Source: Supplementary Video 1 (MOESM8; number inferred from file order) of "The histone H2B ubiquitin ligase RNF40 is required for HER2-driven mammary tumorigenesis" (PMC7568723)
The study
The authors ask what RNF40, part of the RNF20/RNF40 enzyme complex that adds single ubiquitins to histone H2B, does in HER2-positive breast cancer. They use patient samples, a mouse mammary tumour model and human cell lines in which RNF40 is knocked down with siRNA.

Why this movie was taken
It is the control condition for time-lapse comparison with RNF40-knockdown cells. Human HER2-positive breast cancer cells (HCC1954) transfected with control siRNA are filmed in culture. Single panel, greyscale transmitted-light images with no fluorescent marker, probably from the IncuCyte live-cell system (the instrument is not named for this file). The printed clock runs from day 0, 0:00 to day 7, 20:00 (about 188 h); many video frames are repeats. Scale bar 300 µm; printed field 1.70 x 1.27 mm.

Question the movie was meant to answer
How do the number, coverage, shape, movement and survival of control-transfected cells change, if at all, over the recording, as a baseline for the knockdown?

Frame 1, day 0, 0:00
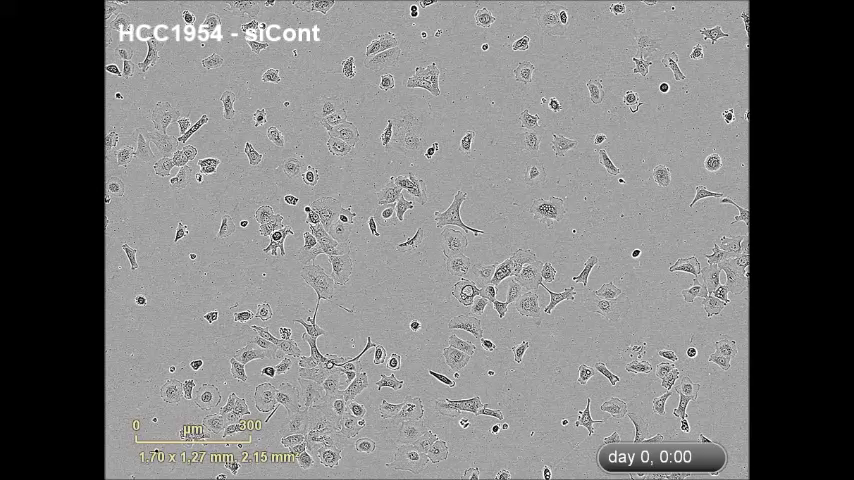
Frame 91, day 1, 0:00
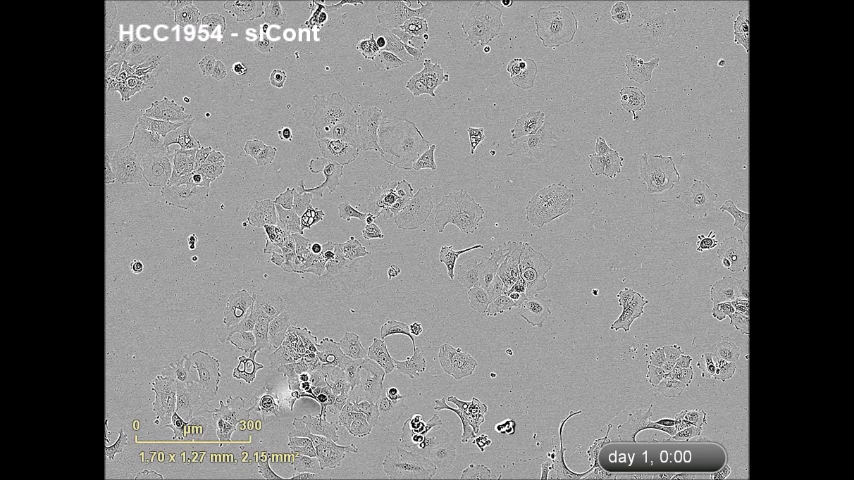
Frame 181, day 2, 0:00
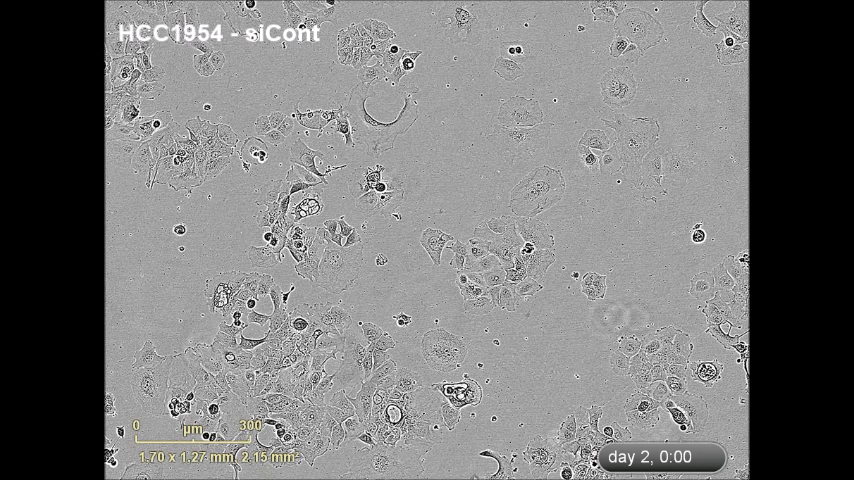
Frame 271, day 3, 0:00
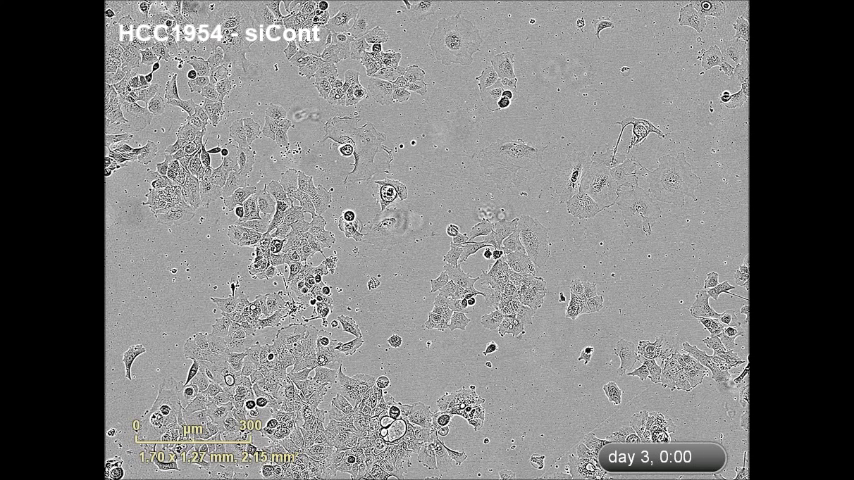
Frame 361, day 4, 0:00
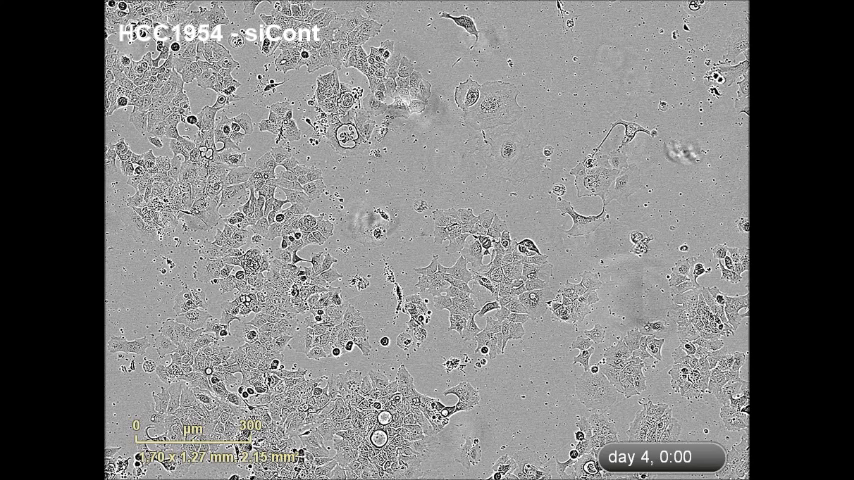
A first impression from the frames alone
The region that stays open was populated at the start and was emptied while dense regions grew. Seen: at day 0 cells are scattered over most of the field, including the upper right. By days 2-3 the upper right holds only a few cells, while the denser left and lower parts expand. The late open area is therefore not just slow to fill: it lost its founders. Inference: survival or division may depend on neighbours (an Allee-like effect, through contact or secreted factors), so one field can contain local extinction and local growth. If RNF40 loss lowers survival slightly, a threshold of this kind could turn a small defect into failure to form a sheet. Migration into islands, edge effects or poor local coating would also explain it.

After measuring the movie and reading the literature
About half of lone cancer cells vanish early
In one film of control breast cancer cells, 16 of 28 cells that touched no neighbour disappeared within a day wherever they sat, so the late-filling corner, which was thinned by about a third but never emptied, needs no special local cause.

First, what failed or is missing. The area test found no positive dependence of growth on starting density; in the knockdown it was negative at later times. Blinded scoring of clustered cells could not be done, and contact was not counted in the knockdown. A causal neighbour effect is therefore not established.

The first reader saw that the corner which stays open was populated at the start and proposed that it lost its founders through an Allee-like effect. The thinning is real and the emptying is not. The movie contains 95 distinct images two hours apart. The upper-right region held about 28 attached cells at the start, 19 at 24 h, then about 20 and 19 at 48 and 72 h. Nine to twelve founders disappeared in the first day, most in place between two images. Survivors spread into large pale cells, some divided, and textured area was steady until 84 h. Reduced stills hide these pale cells, which explains the impression of extinction.

The corner is not evidently special. Of strictly isolated founders followed for 24 h, 6 of 12 were lost there and 10 of 16 elsewhere (p=0.70). With so few cells a modest regional effect remains possible. In control islands about 6-13 of 51 cells were lost, against 16 of 28 isolated ones (p=0.00004-0.007). That suggests an association between contact and retention, but scoring was unblinded, loss in clusters is easier to miss, one island lost about 3-5 of 14, and isolated cells may have been weaker from the start.

The knockdown movie shows similar early loss of isolated cells, 11 of 18 (p=1.0), under slightly different selection rules. Its densest cluster later lost most of its cells, although the main late island lies close by. The idea that RNF40 loss pushes cells below a density threshold is untested.

Best account: uneven seeding left the corner with mostly single cells; about half of single cells were lost in day one; denser parts started ahead and later spread in. Plating stress, weak attachment and detachment at rounding are all open as causes.

The passages and figures examined (Figs 2, 3 and S2) do not report this. The control growth curve is nearly flat in the first day and sparse control cells form colonies, which fits early loss without a strict threshold. Low-number disadvantage is published for BT-474 cells, and a contact advantage within one culture for embryonic stem cells. This is a modest new case of a known kind.

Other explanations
1) Regional Allee-type threshold through secreted factors: predicts worse isolated-cell fate in UR; seen 6/12 v 10/16, and the count plateaued. Too few cells to exclude a modest effect. About 10%.
2) Isolated cells were already weak after plating or transfection: fits the early timing; against it, many vanished after spreading well. Not separable from contact protection. About 30% as the reason for the contact difference.
3) Scoring bias: missed losses inside clusters. The upper end, 13/51, still differs (p=0.007), but a larger undercount could remove it. About 20% as the main reason for the contact difference.
4) Migration into islands: seen for control cell (211,316); most lost UR cells vanished in place. Under 5% as main cause.
5) Poor coating or edge effect in UR: loss is matched elsewhere and survivors spread widely. About 5%.
6) Stills artefact, pale flattened cells overlooked: explains 'emptied', not the founder loss.
7) Mitotic shake-off: some isolated cells became a dark ball and were gone at the next image; 2 h sampling cannot separate division from death. Untested.

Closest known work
Nearest in system: PMC6695196 (opened at passages). BT-474 breast cancer cells, few per well, IncuCyte: slower growth at lower number, best model a weak Allee effect on birth. Same: breast cancer line, time-lapse, low-number disadvantage. Differs: whole-well numbers, effect on birth; its separately fitted death rates rose with starting number, opposite to contact-protected survival.
Nearest in design: PMC4110749 (opened at passages). Human embryonic stem cells: within one culture, cells making contact divided more than isolated ones; high early loss after plating; karyotypically abnormal cells did not need contact. Differs: cell type, and the within-culture contrast was for division.
PMC8923455 (opened at passages): autocrine Allee model with glioblastoma data; proposes the neighbour-number test without doing it.
Abstract openings only: PMC10104879 (mitotic cells adhere less to matrix and more to neighbours), PMC2222748 (contact inhibits apoptosis in colonic epithelial cells).
Left as new: only the HCC1954 case, that isolated-cell loss in one field did not differ by region (6/12 v 10/16).

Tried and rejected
First coverage mask saturated with background noise and jumped at 2 h; second missed pale flattened cells and would have faked emptying; third was used, with no positive density dependence. Cell-centred gallery for clustered cells failed at the picture limit. Checks gave no data. Stage jitter (cumulative up to about 30 px by 48 h) corrected for the galleries. Isolated-cell selection was automatic, then debris and pairs were excluded by eye; minimum gap 6 px in the control and 9 px in the knockdown, with different size cut-offs. Borderline calls: control (410,240) absent only at 24 h, counted lost; knockdown (429,238) collapsing at 24 h, counted lost; control (271,79) divided then stayed rounded, counted alive.

